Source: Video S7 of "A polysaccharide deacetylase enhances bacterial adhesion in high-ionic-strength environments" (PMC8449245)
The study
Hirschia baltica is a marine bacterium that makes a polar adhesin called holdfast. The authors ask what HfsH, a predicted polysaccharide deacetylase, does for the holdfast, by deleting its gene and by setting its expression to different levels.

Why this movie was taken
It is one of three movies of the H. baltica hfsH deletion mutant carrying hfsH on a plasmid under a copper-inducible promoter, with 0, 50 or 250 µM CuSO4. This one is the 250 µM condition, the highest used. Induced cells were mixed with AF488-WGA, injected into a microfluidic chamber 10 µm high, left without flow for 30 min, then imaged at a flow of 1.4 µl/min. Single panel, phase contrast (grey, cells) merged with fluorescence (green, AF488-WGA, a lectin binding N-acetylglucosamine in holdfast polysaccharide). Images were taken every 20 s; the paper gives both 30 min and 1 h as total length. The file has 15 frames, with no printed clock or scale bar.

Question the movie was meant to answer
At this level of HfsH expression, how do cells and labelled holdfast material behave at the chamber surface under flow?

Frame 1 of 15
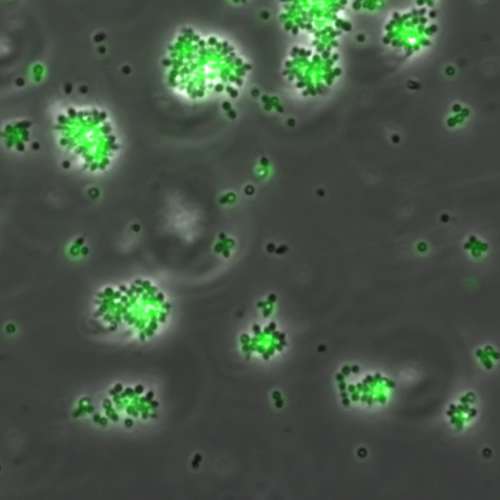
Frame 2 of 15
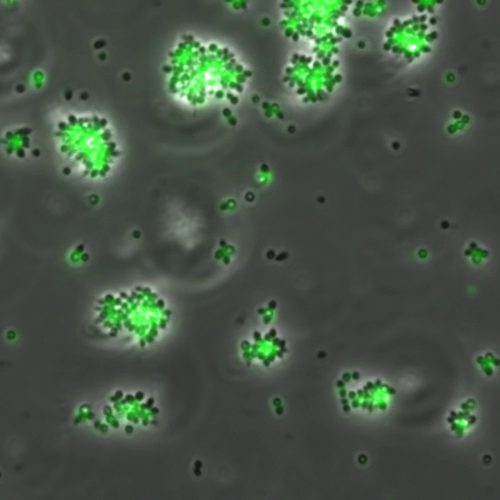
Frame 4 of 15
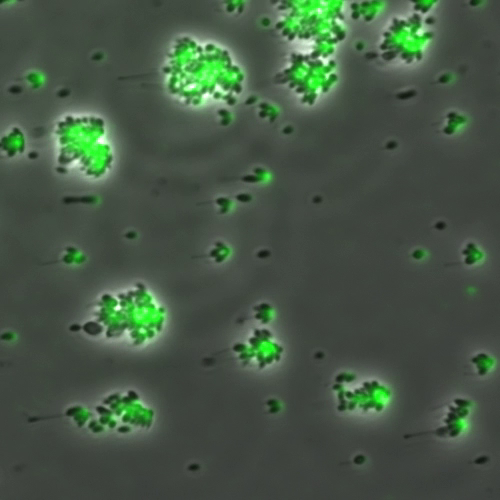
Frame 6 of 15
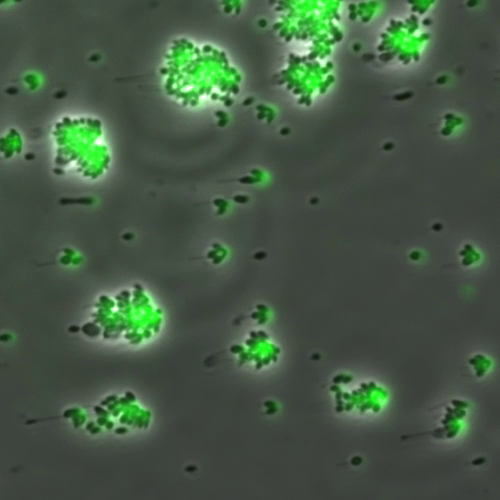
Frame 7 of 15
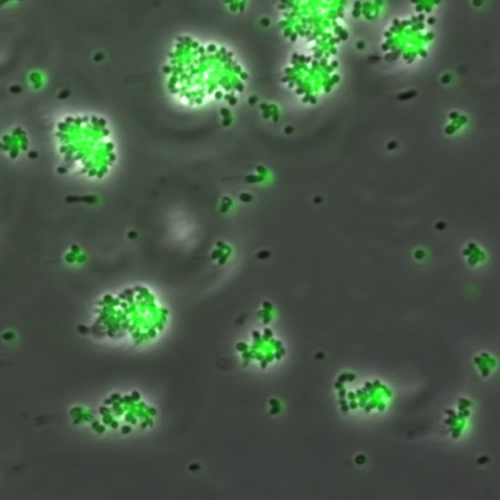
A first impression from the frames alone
Holdfast attachment acts as a self-righting hinge: cells tip under drag and stand up again through loading in both directions. Seen: bodies lie downstream in frames 4-6, stand end-on as rings in frames 8-10, lean the opposite way in frames 11-12, rise by 13, lie the first way in 14 and partly rise by 15. WGA-marked poles keep nearly the same spacing throughout. Inference: the attachment has a preferred near-vertical angle and a recoverable torque, with little plastic creep. Studies of adhesion under flow usually count retained cells and not their angle, so tilt could read out holdfast or anchor stiffness. The spring could lie in the holdfast, the envelope anchor, pole geometry or surface repulsion; a brief reverse flow could also lift bodies.

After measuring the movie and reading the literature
Glued bacteria tip both ways and stand again
In one movie, all of the 20 followed bacteria, each held to glass at one end, lay one way, came back near upright and, where still traceable, lay the other way and back over a nearly fixed foot; flow that stops and reverses is the likely driver, and whether the glue is the spring was not tested.

What would settle the mechanism is missing: no flow record, no proven zero flow, no fast imaging, no tilt stiffness against HfsH level. The claim below is about posture, in one movie.

Hirschia cells with high HfsH expression stay held at one pole while their bodies swing together. I took every body that was isolated while tilted and followed the 20 of 31 that could be matched later. Twenty of 20 lean left in frame 5, none leans beyond 0.7 px in frames 8-10 (these set the reference, so outline is the fairer test), 16 of 16 lean right in frame 12, and 18 of 18 lean left in frame 14. Near-circular outlines rise from 4/20 to 13-14 of 19-20 and fall to 3/16, so about a third are not clearly end-on in the upright frames. Six labelled feet move 1.4-2.8 px while bodies move about 6-11 px. Frames 13 and 15 are only part-upright, and frames 1-2 rest about 1 px from frames 8-10.

The likely driver is flow that varies and reverses, since trailing chains swap sides; this is inferred, and the paper states a constant rate. An upright pose held over three frames, and static wild-type cells that are often end-on, favour a near-upright rest pose over a passing back-flow, without excluding the latter. A defocused clump vanishes in strongly tilted frames, so focus or chamber height may also change.

In static movies 280/584 wild-type and 57/385 ΔhfsH isolated observations are near-circular, in the same direction in all four quarters; cells are counted repeatedly and there is one movie each. Some early single frames showed no difference, and one long wild-type body lies down throughout. In the 0 and 50 µM movies about four survivors flip over about a fixed pole, without an upright pause.

A holdfast spring is untested. Left and right tilt do not correlate across cells (-0.13), which does not help a stiffness reading, and pad shape, repulsion or the envelope anchor fit equally.

The paper reports anchoring and rosettes, not angle; Figs 3 and 4 show poses without comment, and no supplement legend concerns the flow chamber. The nearest paper opened reports rubber-band recoil of ΔhfsK holdfast filaments in flow; pilus-driven standing and creep-free purified holdfast are also known. What is left as new is passive tilting both ways with return near upright, and the static WT/ΔhfsH contrast.

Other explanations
1. Brief back-flow lifts bodies that would otherwise stay down: flow does seem to reverse in three movies (for); upright for three frames and static WT cells upright (against). Sole cause, 0.15. Not excluded, as no flow record. 
2. Near-upright rest pose set by pad breadth, pole shape, surface repulsion or envelope anchor, not holdfast elasticity: fits all the counts; not separable here; 0.45. 
3. Focus or chamber-height shift with pressure: clump vanishes in strongly tilted frames (for); opposite signed leans in 20 and 16 bodies (against). Contributor likely; sole cause 0.03. 
4. Tad pili pulling cells up (known in C. crescentus): unison across the field argues against; 0.05. 
5. Gravity: estimated below thermal energy for one cell; 0.02 (inference). 
6. Shuffled frames: green mean rises broadly and one cell is lost once (against); 0.02.

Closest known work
Nearest: PMC5362036 (opened): C. crescentus ΔhfsK in a flow channel; holdfast filaments stretch and bounce back 'like a released rubber band' and are called elastic. Same: recoverable deformation of holdfast-attached cells in flow. Differs: mutant filaments after rupture, not body angle of well-anchored cells. 
PMC6581867 (opened): C. crescentus swarmers stand upright against flow, tilt measured; active, pilus-dependent, one flow direction. 
PMC5801468 (opened): AFM of purified holdfast, no measurable creep in 120 s, core about 0.37 GPa; no cells or angles. 
PMC4104588 could not be opened: untested lead. 
Left as new: passive tilt of both signs with return near upright in Hirschia, and fewer near-circular bodies in static ΔhfsH than static WT; both one movie each.

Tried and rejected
Hand-picking ring-like bodies: biased, so repeated from bodies isolated while tilted. Static contrast first read from late frames only (59-67% v 11-12%): in single frames it was uneven (WT 45% and 38%, ΔhfsH 50% and 40% at frames 5 and 20, n=5-13), so recounted over all quarters with isolated bodies; it holds but is smaller. Torque law from length: rho -0.79 for left tilt is partly circular, 0.38 (p=0.19) for right, and left v right tilt does not correlate (-0.13), which also speaks against a fixed stiffness per cell. Clump as flow gauge: it only appears or vanishes. Stiffness from jitter: exposure averaging hides thermal motion. First crop montage had misplaced windows.

